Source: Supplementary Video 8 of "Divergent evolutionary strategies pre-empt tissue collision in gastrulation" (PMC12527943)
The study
The authors compare how early embryos of different fly species handle mechanical stress between neighbouring tissues, and use genetics and light to perturb the cephalic furrow, a transient epithelial fold at the head–trunk boundary of Drosophila melanogaster.

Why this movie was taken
To follow embryos long after a local light treatment intended to block the furrow. Embryos express Opto-DNRho1, which inhibits actomyosin contractility where lit; grey is the membrane marker 3xmScarlet-CaaX. Top: Sham-DNRho1 (0% laser). Bottom: Opto-DNRho1 (458 nm, 0.5% laser). Segment 1, about 1 h: coronal sections; blue squares mark the two illuminated regions, one per side, lit every 180 s from 15–30 min before gastrulation. Segment 2: maximum projections of the same embryos, no photoactivation, 10 or 20 min per frame. Ventral view. Arrows mark head involution; rectangles mark the ventral nerve cord region. Text cards are included. Clock (h:m:s) is relative to gastrulation onset, one per embryo. Scale bar 30 µm.

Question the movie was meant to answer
Does the local light treatment at gastrulation affect later embryonic development, and if so where and how?

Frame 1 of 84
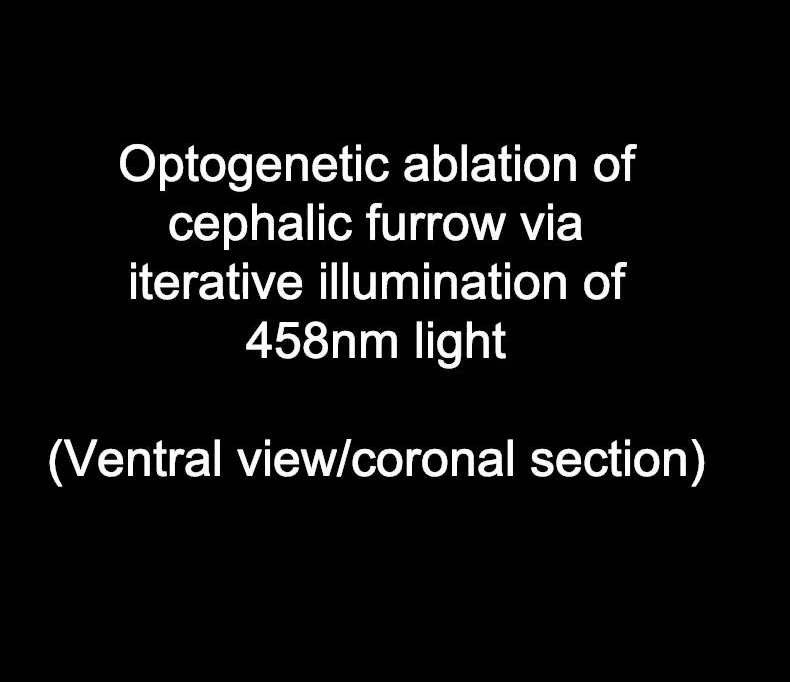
The system is the Drosophila melanogaster embryo as cellularization ends and gastrulation begins, when a single-layered epithelium, newly partitioned from a syncytium, prepares to fold. In earlier work, overlapping Even-skipped and Buttonhead expression specifies a few rows of initiator cells at the head–trunk boundary. Those cells build up lateral myosin tension, shorten along their apical–basal axis and draw their neighbours inward as the cephalic furrow (PMC12527948). The fold later unfolds and leaves no obvious structure, so its function is a puzzle. One idea is that it takes up tissue compressed between the dividing head cells and the extending germband.

Opto-DNRho1 tests this by bringing dominant-negative Rho1 under light control. Where lit, it should block Rho1 signalling, and with it ROCK-driven myosin activation and actin assembly, so initiator cells cannot contract. A similar tool blocked contraction only in the lit patch (PMC8896829). The whole embryo carries the transgene, so restriction to the two lateral furrow sites rests on where the light goes. The 0% laser sham controls for the transgene but not for the light. Later head involution and nerve cord form then report lasting consequences.

No embryo is visible yet. This title card only announces furrow "ablation" by repeated 458 nm light, here meaning blocked contractility rather than killed cells, so the tissue's state cannot be judged.

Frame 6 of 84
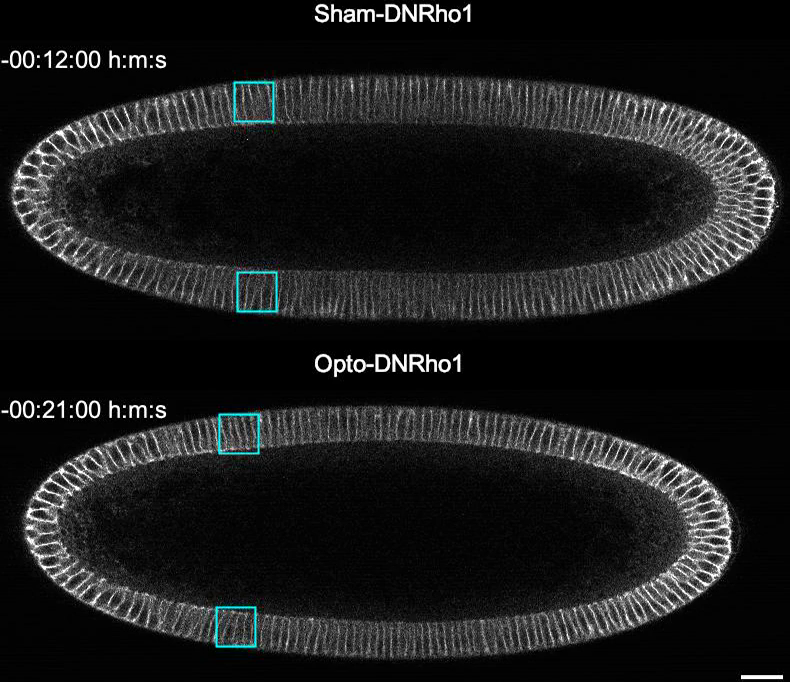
Both embryos are still finishing cellularization, the last step before folding: membrane grows inward between the cortical nuclei, turning the syncytium into a sheet of tall columnar cells around the yolk. CaaX-marked lateral membranes stand nearly parallel along the trunk, with no cleft at either head–trunk boundary. The Opto-DNRho1 embryo has a somewhat shallower cell layer, which fits its earlier clock (−21 versus −12 min) and probably reflects unfinished membrane growth rather than a light effect.

The marked regions span only a few cells on each side, about where the initiators should be. Inhibition before folding would pre-empt their contractility. Rho1 also supports the actomyosin that closes cell bases during cellularization, so light could harm cell formation itself, yet the treated cells still have lateral membranes much like their neighbours'. Whether contractility is blocked cannot be judged until the sham embryo folds.

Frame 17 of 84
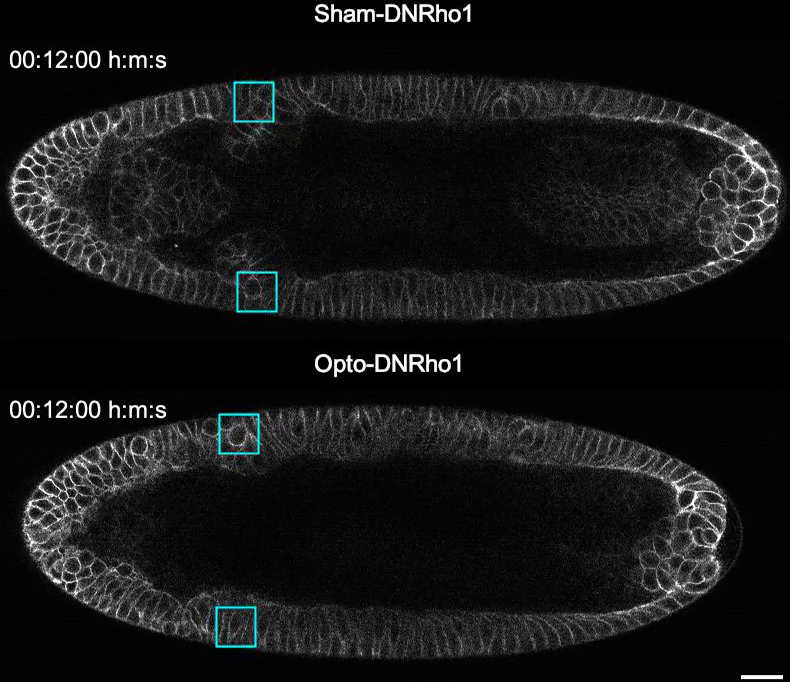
Gastrulation has started in both embryos, but only the sham has formed the cephalic furrow. Its initiator cells shorten and draw inward by about 0 min, a cleft is present by 6 min, and at 12 min neighbouring cells lie rolled deep into the yolk on both sides. In the Opto-DNRho1 embryo, cells at the same sites stay columnar through 6 min and form no deep fold by 12 min, only a slight basal bulge. This fits Rho1 inhibition blocking the initiators' lateral contraction, although myosin is not imaged.

The block looks local: the posterior pole tissue moves inward in both embryos. The sham's fainter internal epithelia, probably midgut or ventral tissue, lack an obvious counterpart in the treated embryo, perhaps because of section plane or pace. Both cell layers reached similar depth by −9 min, supporting an age difference earlier.

A rounded cell in one lit region is probably entering mitosis. Unfolded tissue at the boundary may now have to absorb stress from head divisions and germband extension; buckling is not yet clear.

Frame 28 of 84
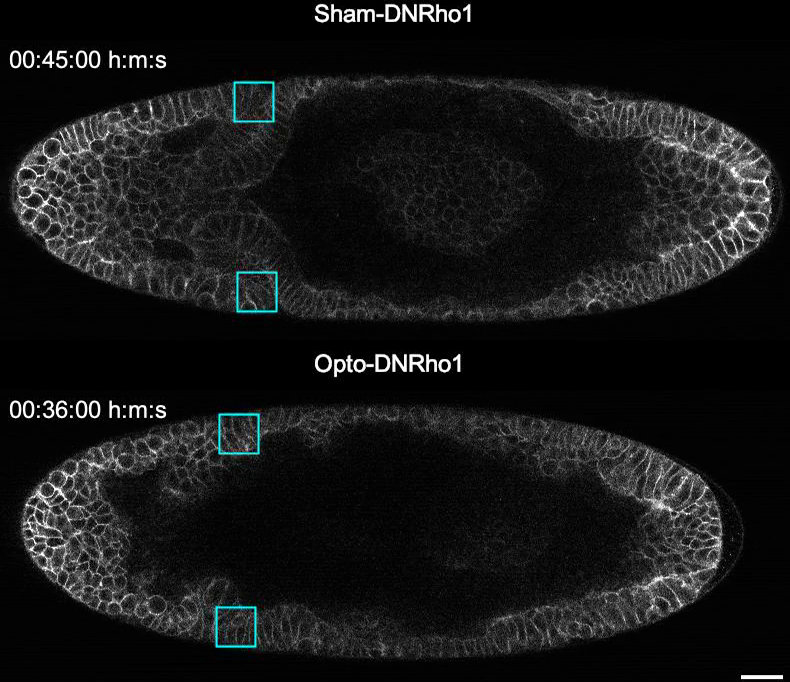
The head–trunk boundary now takes in tissue very differently in the two embryos, while head cells round up for mitosis in both, filling the procephalic epithelium with large spherical cells by about 15–24 min. Those divisions and the extending germband are the proposed sources of compression, though neither force is visible here. The sham's furrow keeps drawing tissue inward to about 80 µm below the surface, and by 39–45 min the two lateral folds nearly meet at the midline. The Opto-DNRho1 flanks bulge inward later, from about 15–18 min, just ahead of the lit sites. One reaches about 60 µm and the other about 45 µm, and neither forms the sham's ordered, arched fold. Their late, unequal onset fits passive buckling, as in other furrow-less embryos (PMC12527948), though leftover initiator contraction could contribute.

The invaginated epithelium with a central seam in the sham, probably posterior midgut, advances about a third of the way along the trunk and then loses its seam, perhaps as its cells divide or become mesenchymal. A fainter counterpart appears in the treated embryo from 18 min, so its earlier absence probably reflected section plane or pace. Posterior epithelium becomes taller in both, suggesting that germband movement continues outside the lit regions. The treated embryo's clock stops at 36 min, so its last image is not a stalled embryo.

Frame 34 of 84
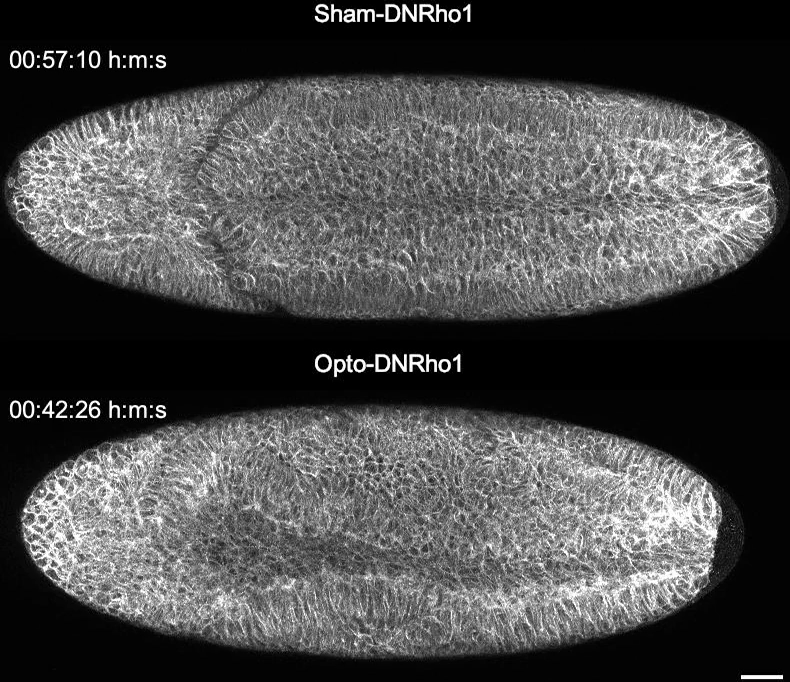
With the light now off, the sham's ventral surface shows its furrow to be one continuous boundary. The cleft wraps from both flanks to the ventral side and bends toward the head near the midline. Behind it, the germband lies roughly symmetrically around a straight ventral midline, where the mesoderm has probably already internalized.

The Opto-DNRho1 embryo has no comparable cleft on either side, so the missing furrow was not an artefact of one section plane. Its age (42 versus 57 min) cannot explain this, since the sham folded deeply by 12 min. Its ventral midline instead bows to one side and widens into a mildly dim area near the head–trunk boundary, possibly a shallow depression, beside irregularly packed epithelium. Compressed tissue with no furrow to take it up may be buckling and skewing the midline. A bowed midline also appears in another treated embryo of this study and not in its sham, which favours a treatment effect, although a rolled embryo or uneven illumination could contribute here. Released Rho1 may recover contractility, but no late furrow is visible. Lasting consequences remain untested.

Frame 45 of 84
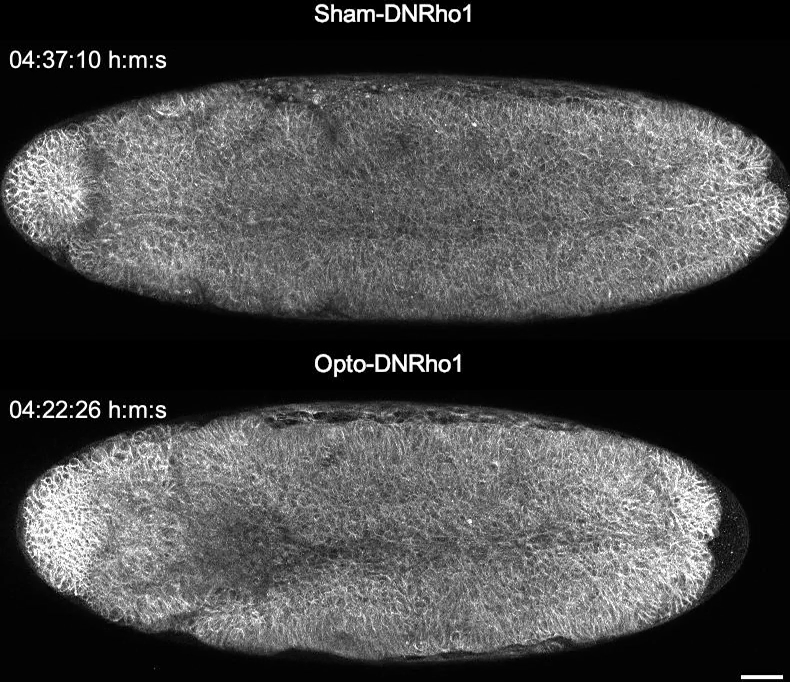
Both embryos pass through the extended-germband stage, and the head–trunk boundary resolves differently in each. The sham's cephalic furrow unfolds: only shallow remnants remain on the flanks at 1:37–1:57, and the surface is smooth by 2:17, fitting its transient nature. The Opto-DNRho1 embryo instead acquires a transverse cleft by 1:22. It deepens around 2:02–3:42, more on one flank than the other, and is fading but still detectable at 4:22. This late fold could be buckling of unabsorbed tissue or recovered contractility after the light stopped. By 4:17 the sham is raising gnathal lobes, so the last stage of the treated groove may be partly segmental.

The treated midline is nearly straight by 2:02, so its early bowing was largely temporary. The dim ventral area behind the boundary also fades by 1:22–2:02, but a dim patch then forms there and darkens steadily from about 2:22, with no sham counterpart. This suggests a secondary sinking or disturbance of the ventral epithelium, though uneven signal is possible.

Trunk and posterior tissues look similar in both. In the head, the sham opens a pit behind its anterior cap at 1:57, probably the stomodeum, which becomes a distinct groove, while the treated counterpart is less defined. Any lasting effect therefore seems local so far; head involution remains untested.

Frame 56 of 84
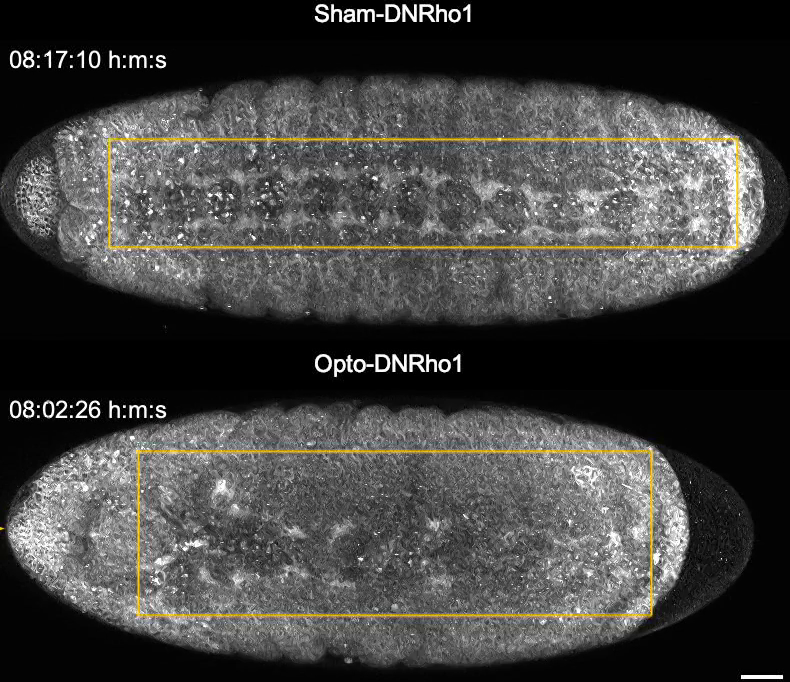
Both embryos move from extended germband into retraction and segmentation, and the treated embryo now differs beyond the lit boundary. In the sham, irregular tissue on one flank, probably amnioserosa, leaves view by 6:37, segmental grooves follow, and the caudal notch rounds out by 7:37. The Opto-DNRho1 embryo keeps that flank tissue until about 7:22 and smooths its posterior end by 8:02, suggesting delayed retraction rather than arrest.

The sham's nerve cord region organizes into paired, membrane-rich clusters repeated per segment, a near-continuous ladder by 8:17. These may be neuropil or glia. In the treated embryo, the dim ventral patch is darkest around 6:02–6:22, collects bright particles, and fades by 7:42. Only sparse, uneven clusters then appear behind it. The 15-minute clock offset cannot explain this, but slower development or altered tissue depth might. The effect is therefore no longer confined to the head–trunk boundary.

In the sham, the gnathal tissue behind the anterior cap advances slightly, its two sides meet at the midline, and the exposed cap shrinks, consistent with early head involution. The treated head stays broadly exposed. From about 5:22 a rounded tissue emerges between its anterior cap and the dim patch, possibly foregut or stomodeal tissue, which the sham's ventral side does not show.

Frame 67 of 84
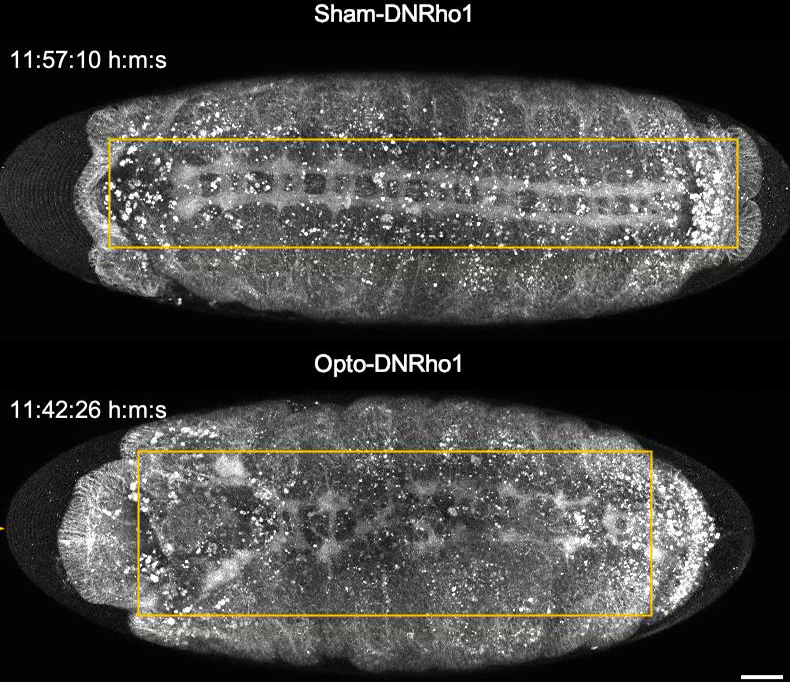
Head involution now separates the embryos clearly. In the sham, the anterior cap pulls away from the eggshell from 8:17 and disappears from the ventral surface by 8:57, leaving paired gnathal lobes meeting at the front; by 9:37 the front is one smooth edge about 45 µm behind the eggshell, fitting internalization. In the treated embryo, the head also withdraws, by about 35 µm after 9:02, but its epithelium stays exposed, and by 11:42 it protrudes as a blunt plug between shoulders of trunk tissue. Movement without enclosure suggests failed or misdirected involution, perhaps because displaced head tissue obstructs the epidermis.

The sham's nerve cord ladder becomes two continuous longitudinal tracts with cross-bridges, narrowing as spaces between them shrink. This supports neuropil with connectives and commissures, though glia may contribute. The treated cord gains clusters and fragments of tract, including a thin oblique one across the middle, but remains gapped, even compared with the sham at 8:17, so a modest delay is insufficient. Two large masses flank the rounded tissue behind the treated head, possibly displaced brain or anterior cord neuropil. Bright, rounded bodies accumulate in both embryos, probably including macrophages carrying dead cells, so they do not indicate light damage by themselves.

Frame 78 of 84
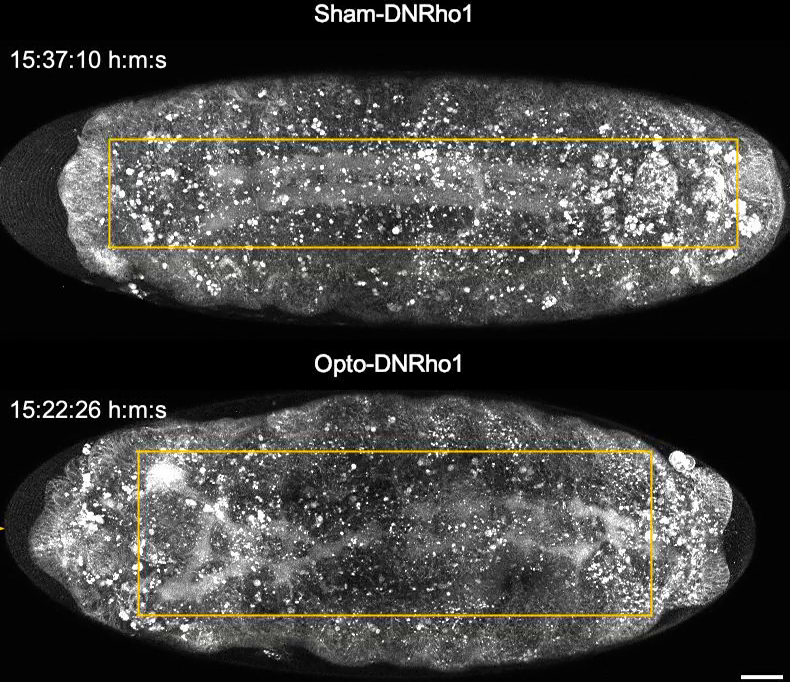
The sham nerve cord is condensing, while the treated cord becomes more connected but does not shorten. In the sham, the paired tracts draw together, the spaces between commissures close, and the posterior end retreats headward by about 75 µm between 11:57 and 15:37. In other work, this rapid tail-to-head phase survives myosin inhibition in glia or neurons and is attributed largely to collagen IV, much of it from macrophages, assembling around the cord (PMC10390342). In the treated embryo, fragments join into short tracts and a pair that diverges posteriorly, the middle is crossed only by a thin oblique tract, and the posterior end hardly moves. Neurites can evidently still grow and probable macrophages are widespread, so the defect more likely lies in tissue layout, which may leave condensation without a coherent cord to shorten.

The treated head plug loses its shoulders by 13:02 and, from about 12:42, pushes forward again by roughly 24 µm as a tapered front. Its epithelium stays exposed, unlike the sham's closed front, so trunk tissue meets the head without enclosing it. From about 13:20, a band links the lateral masses around the rounded tissue, resembling brain neuropil and connectives encircling a displaced foregut. Both embryos keep remodelling, arguing against general arrest.

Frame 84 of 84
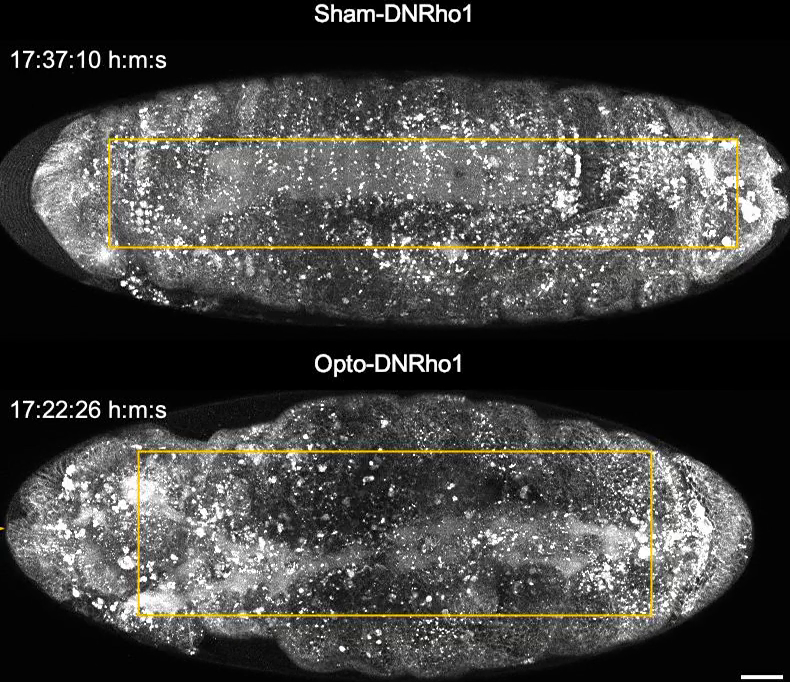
The sham nerve cord now compacts sideways more than lengthwise, while the treated cord narrows without shortening. In the sham, the paired tracts fuse into one broad, even band with no visible gap, while the posterior end retreats only about another 10 µm. This fits the slower later phase of condensation described elsewhere (PMC10390342). The closed head also moves forward by about 20 µm, partly refilling the eggshell. In the treated embryo, the diverging posterior limbs draw together and blur into a crooked band, so some lateral compaction does occur. A thin oblique tract joins this band to the anterior cord tissue by 17:22, so the cord is bent and very uneven rather than wholly broken, but its posterior end holds its position.

The treated body lengthens at both ends to fill the eggshell, yet its head remains an open cone behind which both flanks pinch in from about 16:02. The trunk probably lacks a proper epidermal connection to it. The bright lateral masses persist, while their linking band becomes indistinct.

Lasting defects are therefore clearest in the head and nerve cord, while trunk segmentation continues. This fits tissue displaced when the furrow was blocked, but one embryo per condition and an unlit sham cannot separate furrow loss from direct effects of light or Rho1 inhibition.

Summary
The cephalic furrow forms when initiator cells at the head–trunk boundary contract and draw neighbouring tissue inward. In other work, this absorbs compression between the dividing head and extending germband (PMC12527948). The sham furrow began by about 0 min, was about 60 µm deep by 12 min and had flattened by about 2:17. The Opto-DNRho1 embryo formed no furrow by 12 min. Its flanks then bulged inward late and unequally (about 60 and 45 µm, against the sham's 80 µm), and a transverse cleft appeared from about 1:22 and was still detectable at 4:22.

The embryos later diverged in the head and the nerve cord region. The sham's anterior cap withdrew and left the ventral surface by 8:57, with gnathal lobes closing the front, while the treated head stayed exposed and plug-like at 11:42, then pushed forward as an open cone. The sham cord formed a ladder by 8:17. Its posterior end retreated about 75 µm between 11:57 and 15:37, and its tracts then fused into one broad band by 17:37. The treated cord was sparse and gapped, became joined by a thin oblique tract, and ended crooked with little shortening. Trunk segmentation proceeded in both embryos, with probably delayed germband retraction in the treated one.

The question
Yes in this pair: the illuminated embryo lost its normal furrow (frames 17–34) and later failed to enclose its head and formed a disorganized nerve cord that did not visibly shorten (frames 56–84, clearest at 67 and 84). Trunk segmentation continued, so development was not generally arrested, and the cord defects extended well beyond the lit sites. The movie answers where and how clearly at the level of anatomy, but only partly as to cause. It shows one embryo per condition, the sham received no 458 nm light, and neither myosin nor neural markers are imaged. A companion movie shows early midline distortion after both light treatment and btd loss, which favours furrow loss for that early effect but does not reach these late stages. Furrow loss, direct Rho1 inhibition and phototoxicity therefore cannot be separated for the late defects.

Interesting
1. The treated embryo formed a cleft after illumination ended, deepest around 2:02–3:42. It could be passive buckling or recovered contractility. The cleft is clear, its cause uncertain. Myosin imaging, tissue-cutting lasers and continued illumination could distinguish these.

2. A dim ventral patch behind the boundary, between the two lit flanks, preceded the disordered cord there. It was not continuous with the mild dimness at 0:42, which faded by 1:22–2:02; it darkened from about 2:22, peaked at 6:02–6:22 and was gone by 7:42. Tissue may have sunk or been disrupted hours after the light stopped, although reduced signal or depth could contribute. Confidence is moderate to low. Tracking patch cells and staining for neuroblast, midline and axon markers, with a light-only control lacking Opto-DNRho1, would test it.

3. The treated cord's posterior limbs drew together without the cord's end moving headward. Lateral compaction and lengthwise shortening may be separable, with shortening requiring a coherent cord, normal head anchorage or a normal collagen IV sheath, which drives much of the fast phase in other work (PMC10390342). The difference is visible, the explanation speculative. Imaging collagen IV, macrophages and neurites, then cutting a normal cord or its anterior attachment before condensation, would test it.

